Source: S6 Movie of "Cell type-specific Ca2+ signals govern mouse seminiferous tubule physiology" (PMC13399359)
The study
The authors image calcium in the cell types of the mouse seminiferous tubule (Sertoli cells, peritubular cells and premeiotic germ cells), in tissue slices and in the testis of living, anaesthetised mice, and test which mechanisms and hormones influence it.

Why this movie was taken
It is part of the description of spontaneous Sertoli cell activity in vivo, without hormone treatment. Adult male AMH-Cre × GCaMP6f mice express the calcium indicator GCaMP6f in Sertoli cells (brighter when calcium rises). The exposed testis, still connected to its blood supply, is filmed by multiphoton microscopy. Fields of view usually contain several tubules. The movie opens with a green fluorescence image under a title label; later frames use a pseudocolour scale from dark purple (low calcium) to yellow (high calcium). Single panel. In vivo images were acquired at about 2 frames per second; playback is labelled 45x. No clock is printed, and the exact duration of this recording is not stated. Scale bar 100 µm.

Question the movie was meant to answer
Does calcium change in Sertoli cells in the living testis, and if so where, when and for how long?

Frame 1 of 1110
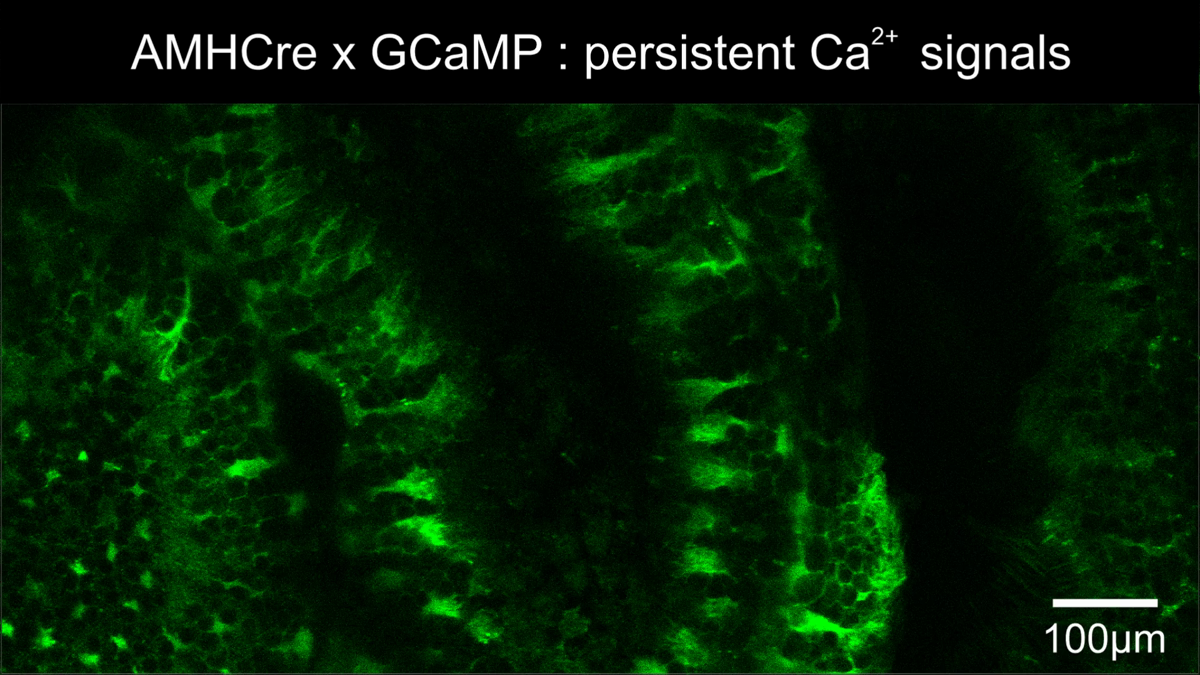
The movie looks into the wall of seminiferous tubules in a living testis, where Sertoli cells support sperm production. Each Sertoli cell stands on the basement membrane and reaches toward the lumen, wrapping thin processes around successive generations of germ cells. Neighbouring Sertoli cells join in tight junctions near the base, forming the blood-testis barrier. They nourish germ cells, remodel their contacts as germ cells move inward, and release mature spermatids. Calcium could help regulate junctions, cytoskeleton and secretion, so the experiment asks whether it changes spontaneously, with blood supply intact and no added hormone.

GCaMP6f fills Sertoli cytoplasm, so the unlabelled germ cells stand out as round gaps in a bright lattice. Where the optical plane cuts the wall lengthwise, Sertoli columns fan out toward dark central spaces, probably lumens; where it grazes the wall, they form a honeycomb or isolated patches. The cells are not uniform: one branched cell, several columnar stretches and a honeycomb patch at one tubule's edge outshine their neighbours. These may hold higher calcium, but indicator expression, cytoplasmic thickness and depth also affect brightness. The title announces persistent signals, yet one frame cannot show duration; changes within the same cell must establish that.

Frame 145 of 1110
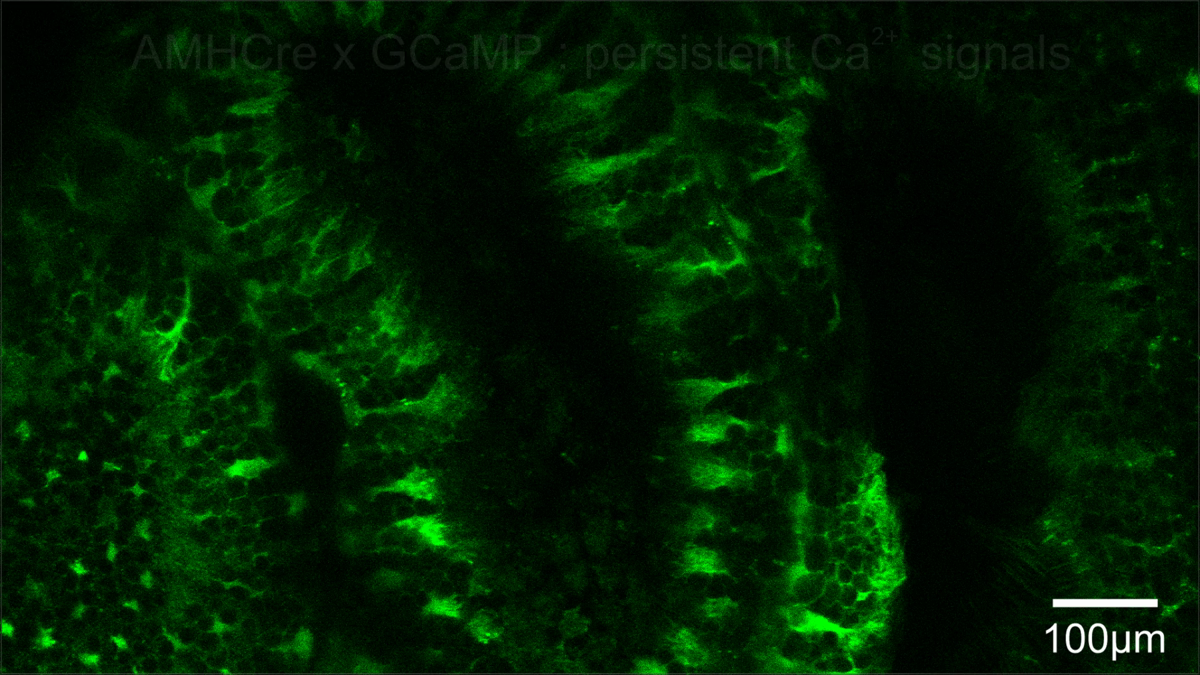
The Sertoli cells show no change in calcium over this stretch: the branched cell, the columnar cells along the lumens and the honeycomb patch all keep the same GCaMP6f brightness and outline. This steadiness should not yet be read as sustained calcium. Even the fine speckle within the cells appears unchanged, so this is probably one still image held under the title rather than live recording, and it would look the same whether calcium was stable or fluctuating.

As the title fades, the uncovered strip shows the epithelium continuing, with more Sertoli columns reaching toward the dark central spaces. The image therefore serves as an anatomical map and a baseline of uneven indicator brightness. Whether the brightest cells are holding high calcium, or simply contain more indicator or more cytoplasm in the optical plane, remains open until the same cells can be followed through time.

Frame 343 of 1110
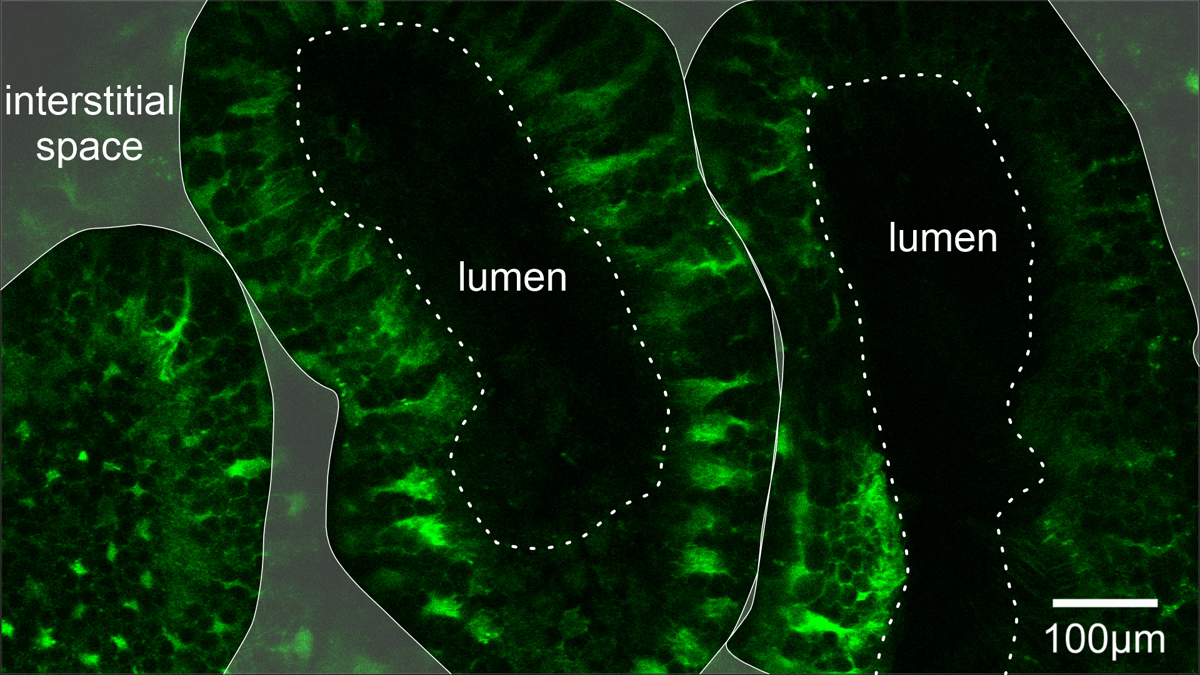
The Sertoli cells show no calcium change here: signal and fine speckle are unchanged, which again fits a held still, so persistence is untested. What the outlines add is each cell's polarity. At least three tubules are in view, separated by interstitium, which in testis carries vessels and Leydig cells. In the two tubules with marked lumens, the Sertoli columns run from the basement membrane side, where the blood-testis barrier lies, toward the lumen, where spermatids are held and released. The third shows no lumen, so the plane probably passes through its wall, cutting Sertoli cells into patches and the branched profile.

The honeycomb patch, earlier placed at a tubule's edge, actually borders the lumen, so its high GCaMP6f signal is in the inner epithelium, around germ cells. The narrow dark gap beside the third tubule is interstitium, not lumen. Faint signal in the interstitium is probably out-of-focus fluorescence, autofluorescence or off-target expression.

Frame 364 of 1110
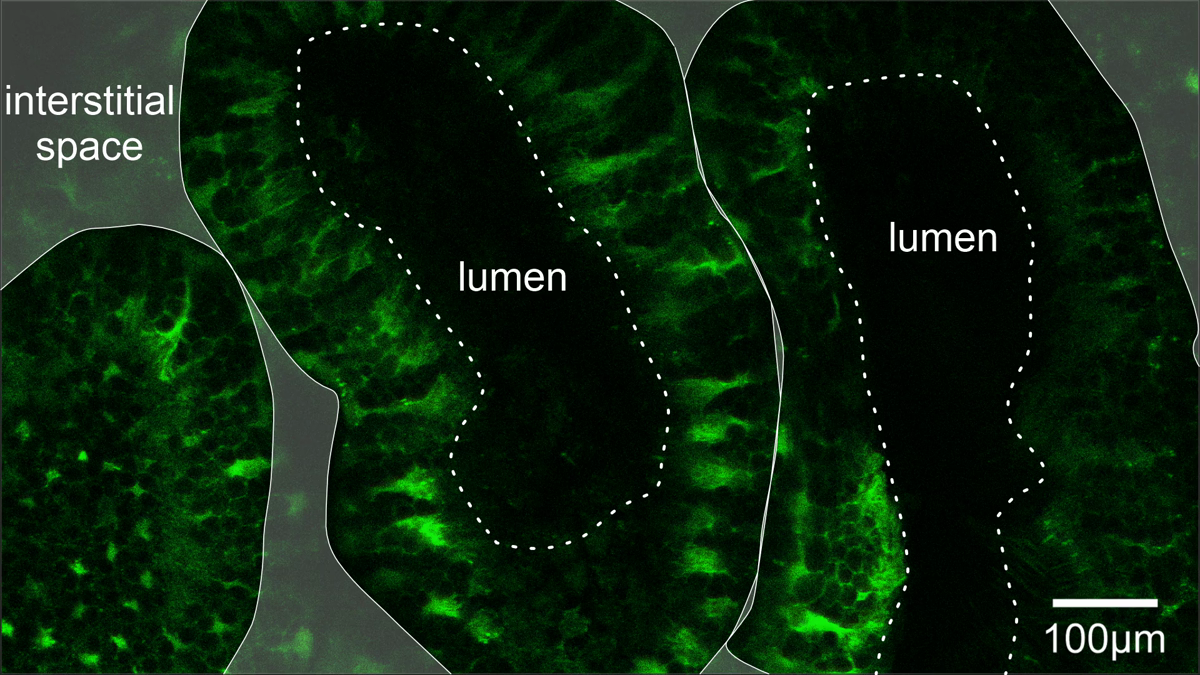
The Sertoli cells show no calcium event over this short interval. The columns around the two lumens, the branched cell and the bright honeycomb region all keep their shape and relative GCaMP6f brightness. The signal looks slightly softer and dimmer in several cells at once, with finer grain; a change shared across separate tubules is more likely a switch or fade between images than a coordinated fall in calcium. The bright cells therefore still cannot be called persistently active.

The honeycomb shows how closely Sertoli cytoplasm surrounds the germ cells: its thin walls enclose wider gaps toward the base and smaller ones nearer the lumen. This probably reflects larger spermatocytes giving way to smaller round spermatids, although the angle of the optical cut also affects gap size. If calcium rises in these thin processes, it could act right beside the germ cells, but nothing here yet shows such a rise.

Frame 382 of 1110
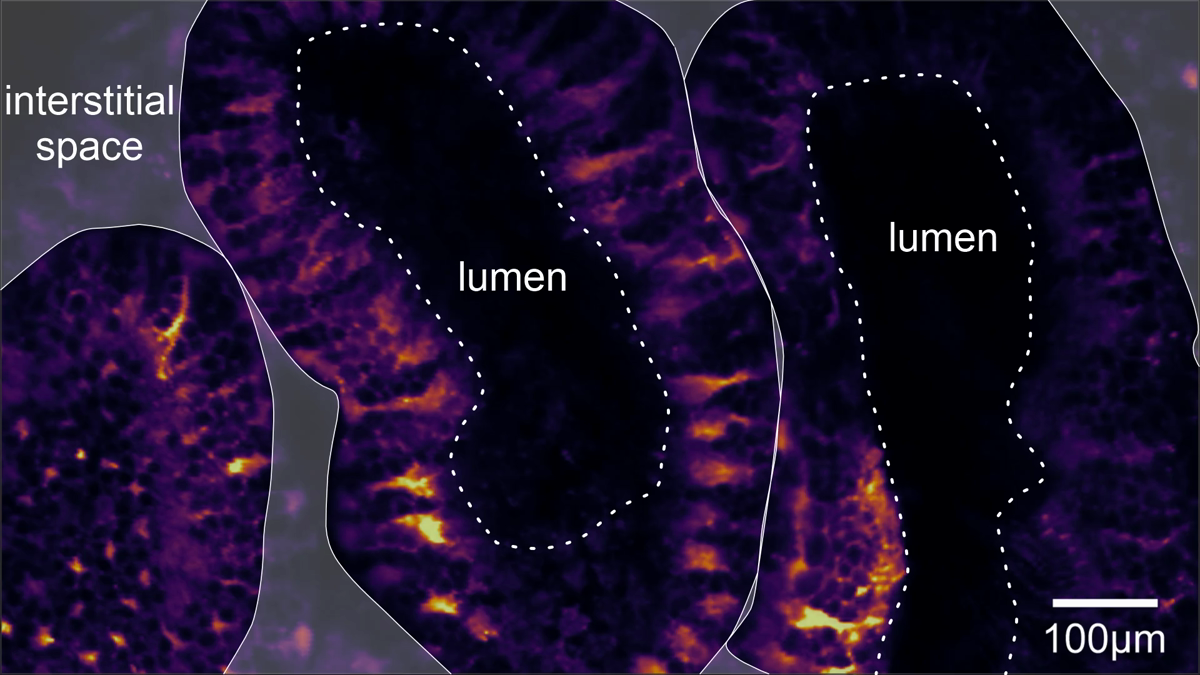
The Sertoli cells show no calcium event here. The display dissolves from the fluorescence image to the calcium pseudocolour scale, and the same cells keep their shape and rank order throughout, which supports the earlier reading that the shared dimming was a fade.

The scale makes the differences between cells clearer. The strongest GCaMP6f signal sits in a few columns of the middle tubule, in scattered profiles of the tubule without a visible lumen, and at the lower end of the honeycomb region, while the far wall of that honeycomb tubule stays dim. Bright columns stand beside much dimmer epithelium. If this reflects calcium, individual Sertoli cells are setting their own level despite the gap junctions known to couple them, but uneven indicator expression or cutting plane could look the same. Germ cells and lumens are dark because they lack the indicator, so their darkness does not report low calcium.

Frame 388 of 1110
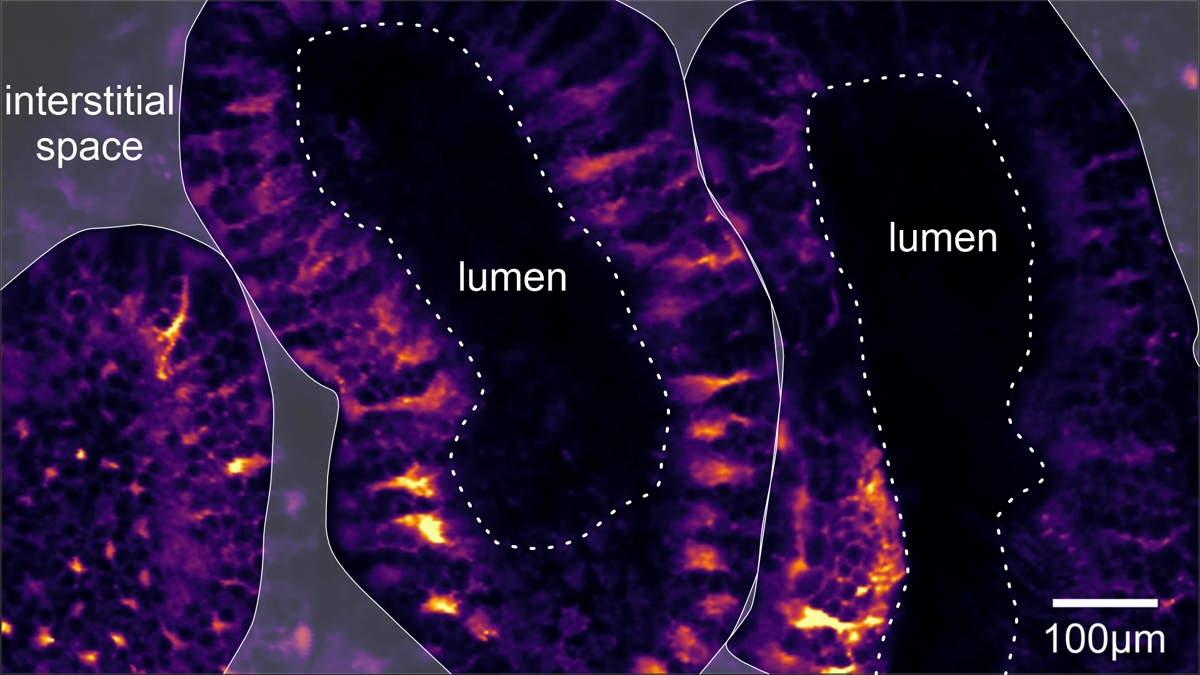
The Sertoli cells show no calcium event here. The slight gain in contrast is shared by all three tubules and then stops, as expected when the fade into the pseudocolour scale finishes. Too little time has passed to show whether the bright cells are persistently active.

The settled scale does show where signal lies within single cells. In the middle tubule, several bright Sertoli cells are broadest and brightest toward the lumen and taper to a dim stalk toward the basement membrane. The honeycomb's strongest mesh also lies beside its lumen, although a band of signal runs nearer its base. If this reflects calcium, much of it is probably on the luminal side of the blood-testis barrier, where Sertoli cytoplasm holds meiotic germ cells and spermatids. Thicker cytoplasm there, or a stalk leaving the optical plane, could produce the same gradient. Only a change over time within one cell can separate these.

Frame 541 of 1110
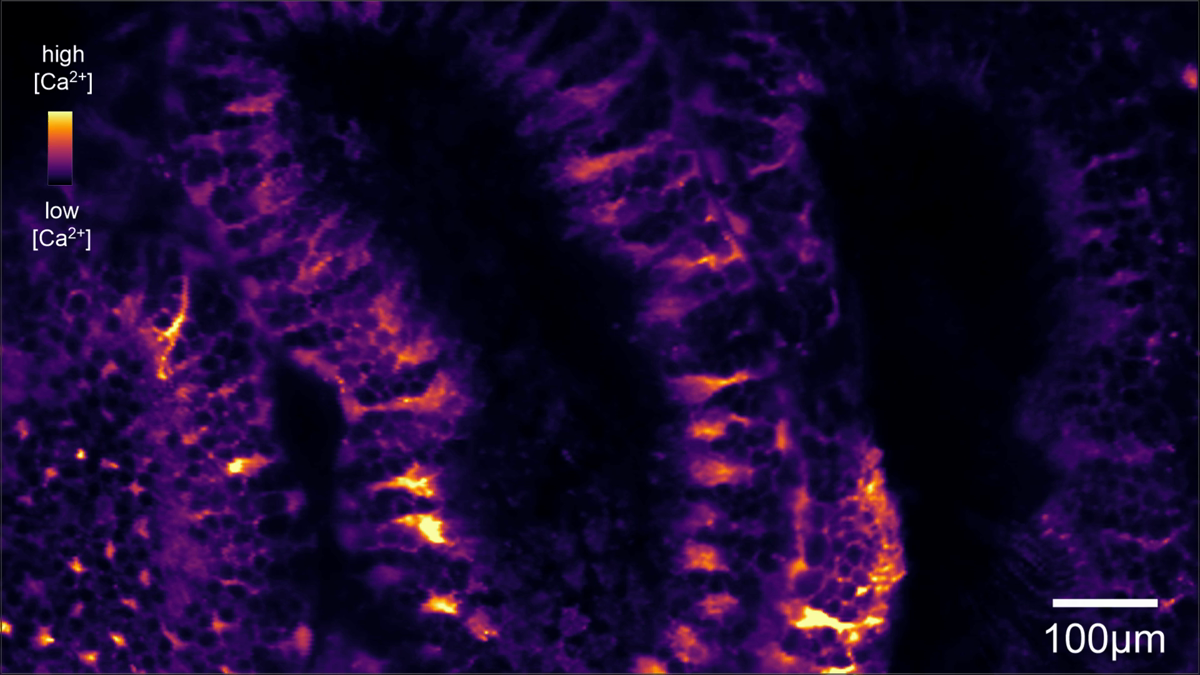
The Sertoli cells show no calcium event here: the branched cell, the bright columns and the honeycomb keep the same GCaMP6f signal and fine texture, so this is still probably a held image and persistence remains untested. The calcium scale that appears ranks fluorescence from low to high; it is not a calibrated concentration, so uneven indicator or cytoplasm remains an alternative.

With the outlines gone, the tissue between tubules is easier to judge. Where the two tubules with lumens touch, their Sertoli cells stand almost base to base, separated only by a thin wall that in testis consists of basement membrane and flat peritubular cells. The pocket beside the tubule without a lumen is nearly black, as expected of interstitium without the indicator. Hormones and nutrients from interstitial vessels must cross that wall to reach the Sertoli bases, yet the brightest columns are not confined to bases bordering the open pocket.

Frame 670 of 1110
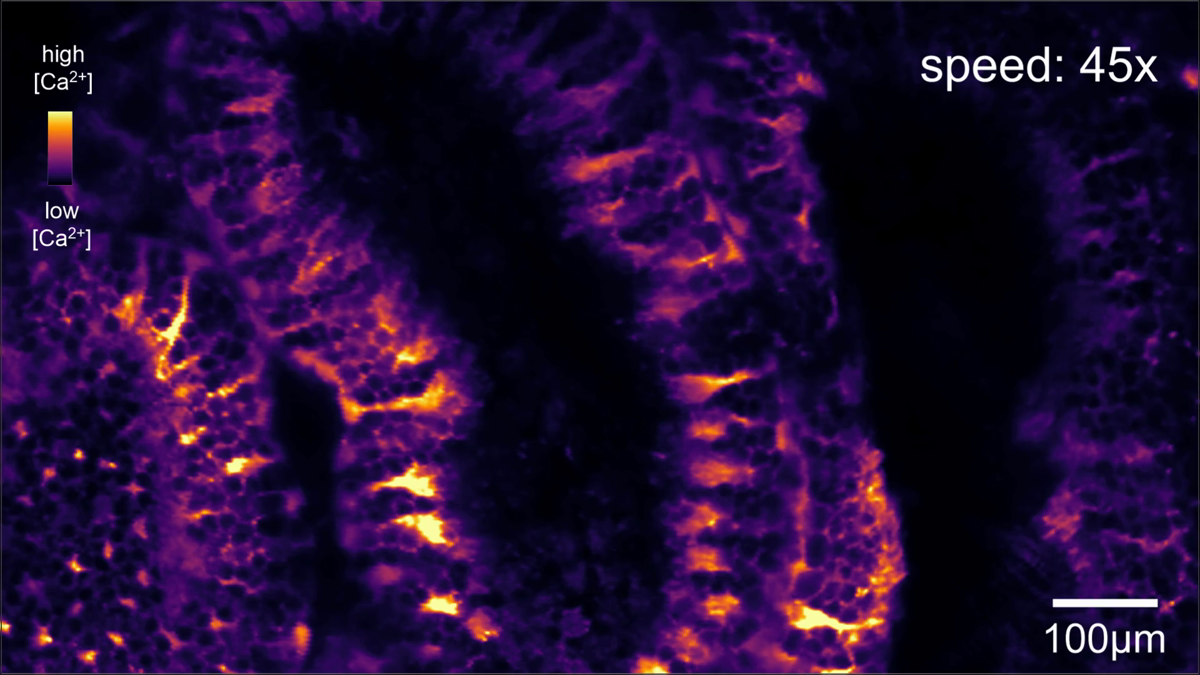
Sertoli cells now change calcium individually, the first evidence here of spontaneous activity. The image is held until about frame 630, so all the change falls in the last 40 frames, roughly a minute of real time at 45x. Around the branched cell, a neighbouring profile and several thin processes lower in the same wall brighten between germ cells. Across the interstitial pocket, one column of the middle tubule brightens by about half along its length, from base to lumen, so calcium is not confined to the luminal side. A patch in the far wall of the honeycomb tubule also rises, while parts of the honeycomb dim slightly.

Germ-cell gaps stay in place to within about 2 µm and the brightening cells keep their outlines, so calcium changes explain this better than a focus shift. The far-wall patch is the exception: its pattern changes, so movement may contribute there. The clustering near the branched cell could reflect gap-junction coupling, a shared local cue, or several processes of one cell; no spreading wave is resolved. Store release or calcium entry could drive the rises. The brightest middle-tubule columns stay high, consistent with persistent calcium, but the live stretch is still short.

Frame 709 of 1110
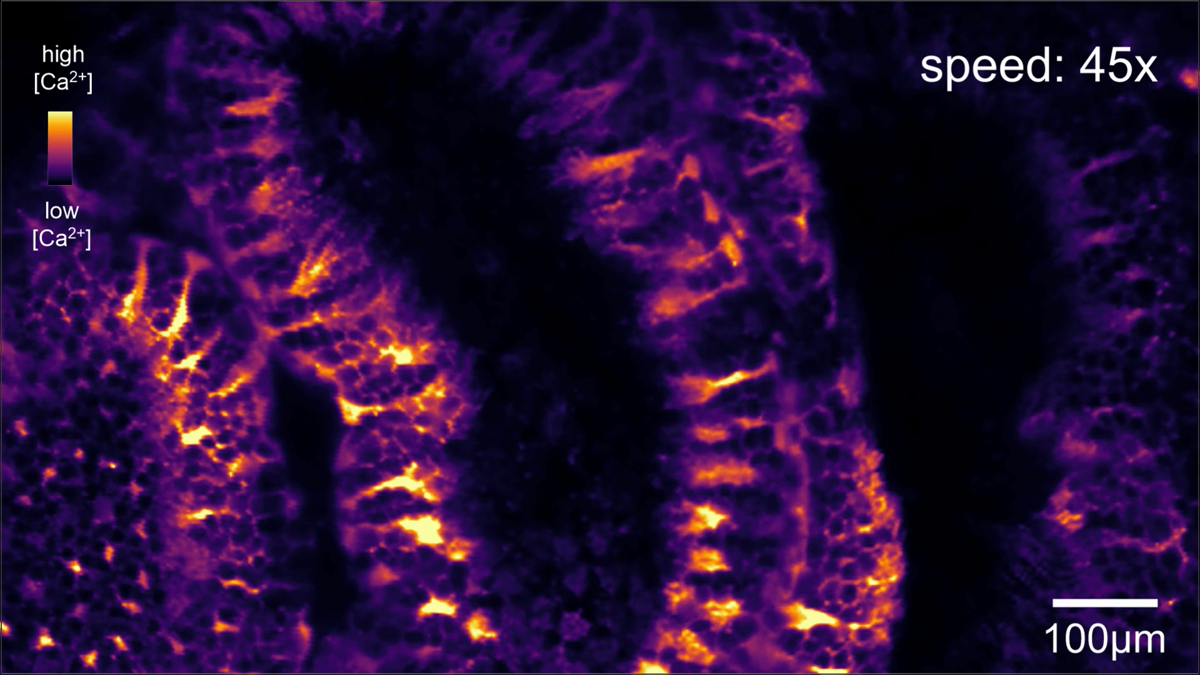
The Sertoli cells split into two behaviours: a few hold a high signal, while many others go on changing, partly in calcium and partly because the section through the epithelium shifts. In the first half of the interval, stalks beside the branched cell brighten up to the tubule wall. They were already faintly outlined there, so calcium rising inside them is probably part of the change. Meanwhile germ-cell gaps rearrange, and the column beside the interstitial pocket brightens at its foot while its luminal part breaks into mesh. The tissue then stays nearly steady.

Sideways movement is only 2–3 µm, but outlines also alter in cells whose brightness does not change, in all three tubules. A slow shift in depth, from drift or tubule deformation, therefore probably accompanies the calcium changes. The brightest luminal columns of the middle tubule stay high throughout, which fits persistent calcium in individual Sertoli cells, although strong indicator expression remains possible. Near the branched cell, one profile dims while its neighbours brighten, a local difference that shared movement explains poorly.

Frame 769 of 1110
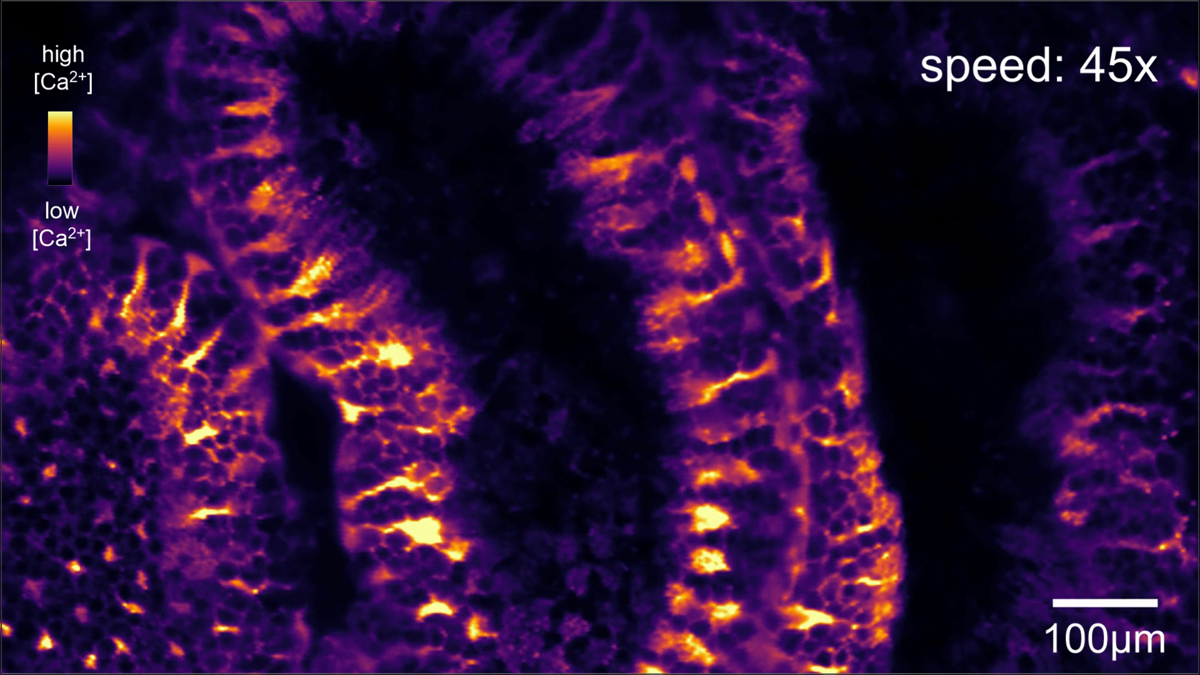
The brightest Sertoli cells hold their high signal while the epithelium slides slowly through the optical plane. In the middle tubule, the most intense profiles on both sides of the lumen stay bright throughout, while weaker columns beside them break into mesh and rings around germ cells sharpen in the neighbouring wall. These gradual rearrangements occur in several tubules, so slow drift or slight tubule deformation explains them better than many separate calcium events. High signal surviving a changing section makes a chance cut through thick cytoplasm less likely, and favours sustained calcium or strong indicator expression in those cells.

One change is more local: in the honeycomb tubule, a Sertoli process curving around a germ cell at the lumen edge brightens steadily from a dim outline. Calcium could be rising there, but the process also changes shape, so more of it may simply have entered the plane. No brief spike or wave between neighbours is resolved.

